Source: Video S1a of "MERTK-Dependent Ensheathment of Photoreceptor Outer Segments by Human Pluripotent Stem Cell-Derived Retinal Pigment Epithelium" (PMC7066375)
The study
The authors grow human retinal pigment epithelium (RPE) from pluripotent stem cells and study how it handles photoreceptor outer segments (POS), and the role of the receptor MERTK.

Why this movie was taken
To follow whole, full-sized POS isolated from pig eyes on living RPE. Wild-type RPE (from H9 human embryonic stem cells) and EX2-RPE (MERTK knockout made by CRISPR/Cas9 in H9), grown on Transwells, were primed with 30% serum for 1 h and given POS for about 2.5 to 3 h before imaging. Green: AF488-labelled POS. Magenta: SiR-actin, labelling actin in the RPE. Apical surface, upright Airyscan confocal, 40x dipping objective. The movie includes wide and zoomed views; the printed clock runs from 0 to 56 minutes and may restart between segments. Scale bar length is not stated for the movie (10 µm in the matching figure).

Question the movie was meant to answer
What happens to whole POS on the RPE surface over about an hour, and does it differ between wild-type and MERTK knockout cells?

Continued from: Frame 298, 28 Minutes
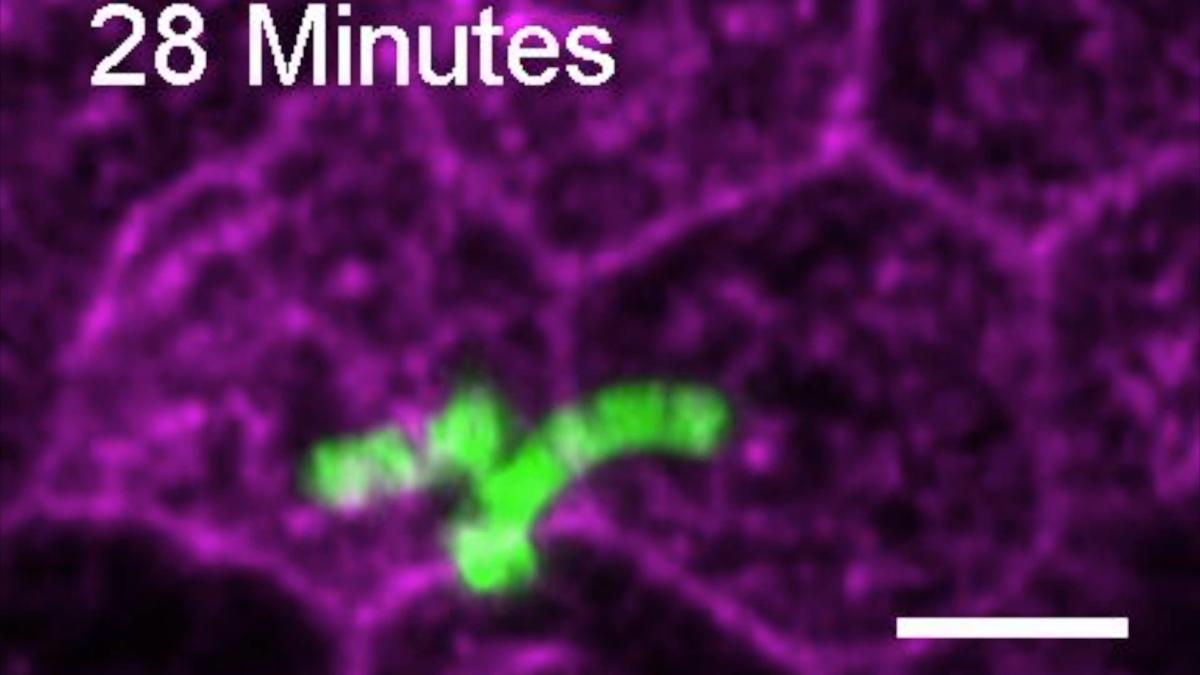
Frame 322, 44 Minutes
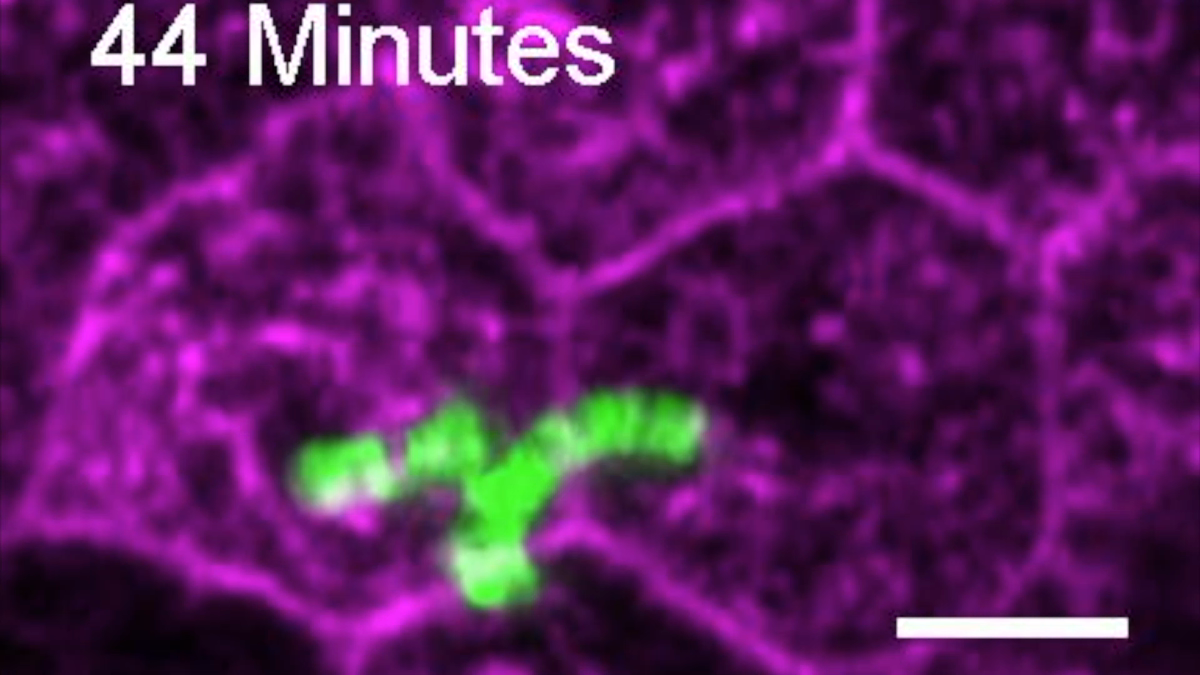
MERTK-knockout RPE keeps a grip on the rod's notch without cutting further. Actin brightens along the rod's lower edge by 32 minutes and sits as a wedge in the notch at 36 and 40, and by 44 a narrow, actin-containing gap is clear on that side. POS signal at the notch is still about half that of the flanking parts, as it was by 20 minutes, so the gap looks sharper without being deeper. Actin staying at the same place along the rod suggests a persistent contact that may pinch weakly without MERTK, or fill a pre-existing crack. The two parts stay aligned and close together and release no granules, so a completed cut is not shown; slight tilting could also expose the gap.

The curved arm's tip draws back slightly, consistent with flexing, while the rounded end stays at the belt. The arm's transverse lines are sharper again by 44, so their earlier fading was probably a focus effect and not evidence against cutting. Compared with the wild-type cell's rapid shredding, the knockout's engagement remains slow and limited.

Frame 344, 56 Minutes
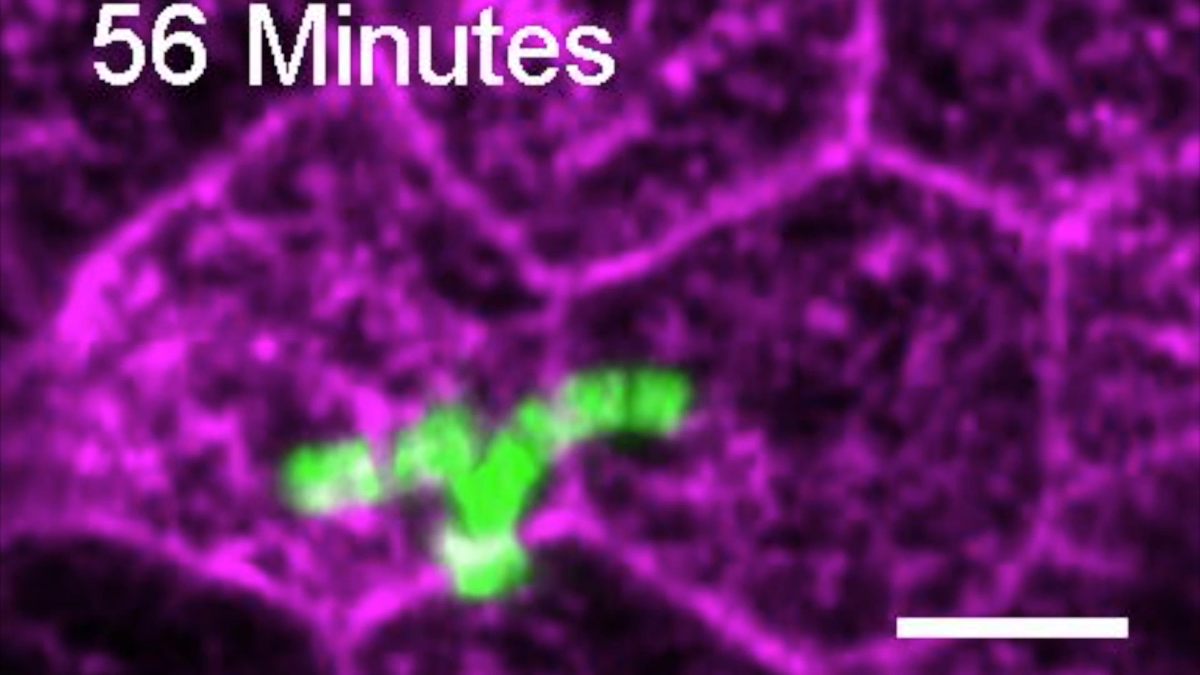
MERTK-knockout RPE reaches the end of the hour with its POS assembly still held together, despite a persistent actin contact at the rod's notch. The narrow gap there neither widens progressively nor releases granules. By 56 minutes a broader wedge of actin reaches it from the side facing the host cell's interior, while actin along the outer part's lower edge is less distinct. The apex is therefore probably still shifting its grip around this site. Without MERTK, such contacts may be too weak or poorly coordinated to finish a cut, although the gap could also be an old crack into which actin-rich processes extend.

The curved arm's tip reaches outward at 48 minutes and draws back by 56, with its transverse lines still present but not opening, as expected for flexing on a tether. The rounded end stays at the junctional belt. The wild-type cell had largely shredded its POS by 28 minutes, so the contrast fits MERTK promoting fragmentation more than attachment, but this close-up comparison rests on one example per genotype.

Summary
RPE clears photoreceptor debris with its actin-rich apical surface. In other work, integrin αvβ5 tethers POS and MERTK triggers the actin remodelling for ingestion; RPE lacking MERTK rarely builds actin cups under bound POS (PMC8394172). Wild-type cells already carried granular clusters beside compact POS at 0 minutes, after about 3 hours of exposure. They then visibly reworked a minority. A crescent became pieces by 12 minutes. A central POS lost one lobe by 8 minutes and another by 28, each then becoming granules. A large body lying over two cells narrowed at their border by 36 to 44. The close-up replays the crescent: it gapped by 4 minutes, was mostly granules and beads by 28, and its surviving rod was drawn back from the cell border by 48, with actin along it.

MERTK-knockout cells held mostly compact POS through 56 minutes. A few loosely bound POS wandered, rolled or pivoted. The replayed close-up assembly flexed and kept actin at a notch, which deepened by 20 minutes and then stalled, releasing no visible granules by 56. Junctional belts stayed continuous in both epithelia.

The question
The movie answers this partly. Wild-type RPE can break whole POS into fragments on or near its apex, with actin at the breaks, whereas knockout RPE binds POS but shows no clear fragmentation. The crescent at 4 to 28 minutes, the central wild-type POS at 8 to 32 and the knockout assembly at 0 to 56 show this best. Across the wide views, 21 of 45 wild-type POS sites were split into four or more pieces at 0 minutes and 17 of 41 at 48, against 2 of 48 and 2 of 46 in the knockout. MERTK therefore probably promotes fragmentation more than attachment. The wild-type share did not rise during the hour, so most granular clusters formed before imaging, and some may predate binding. Each close-up enlarges a POS already in its wide view, so it adds detail but no new example. Ingestion is unresolved in one plane, each genotype is one field, and no rescue is shown.

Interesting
1. Knockout actin stays at one notch from 0 to 56 minutes, first on one side and later the other, and the notch deepens by 20 minutes without a completed cut. MERTK-independent contacts, perhaps through integrin, may grip but not finish cutting. Confidence is moderate for the contact and low for its cause. Fast z-stacks with αvβ5 blockade, MERTK re-expression and Rho kinase inhibition, which restored cups and uptake in other MERTK-lacking RPE (PMC8394172), would test it.

2. Wild-type RPE leaves some smooth, rounded POS whole for nearly an hour while clusters nearby are granular. These POS may expose less phosphatidylserine, or their host cells may be less active. Confidence is high for the persistence and low for the reason. Label phosphatidylserine with a non-blocking probe, score fate per POS, and add fresh POS to the same cells.

3. The wild-type cell drew its surviving rod back from its border while a POS strand linked the rod to fragments. The strand may help one cell retain a large meal. Confidence is moderate for the retraction and low for tethering. Laser-cutting the strand, or acutely inhibiting actin or myosin II, would separate tethering from direct actin pulling.

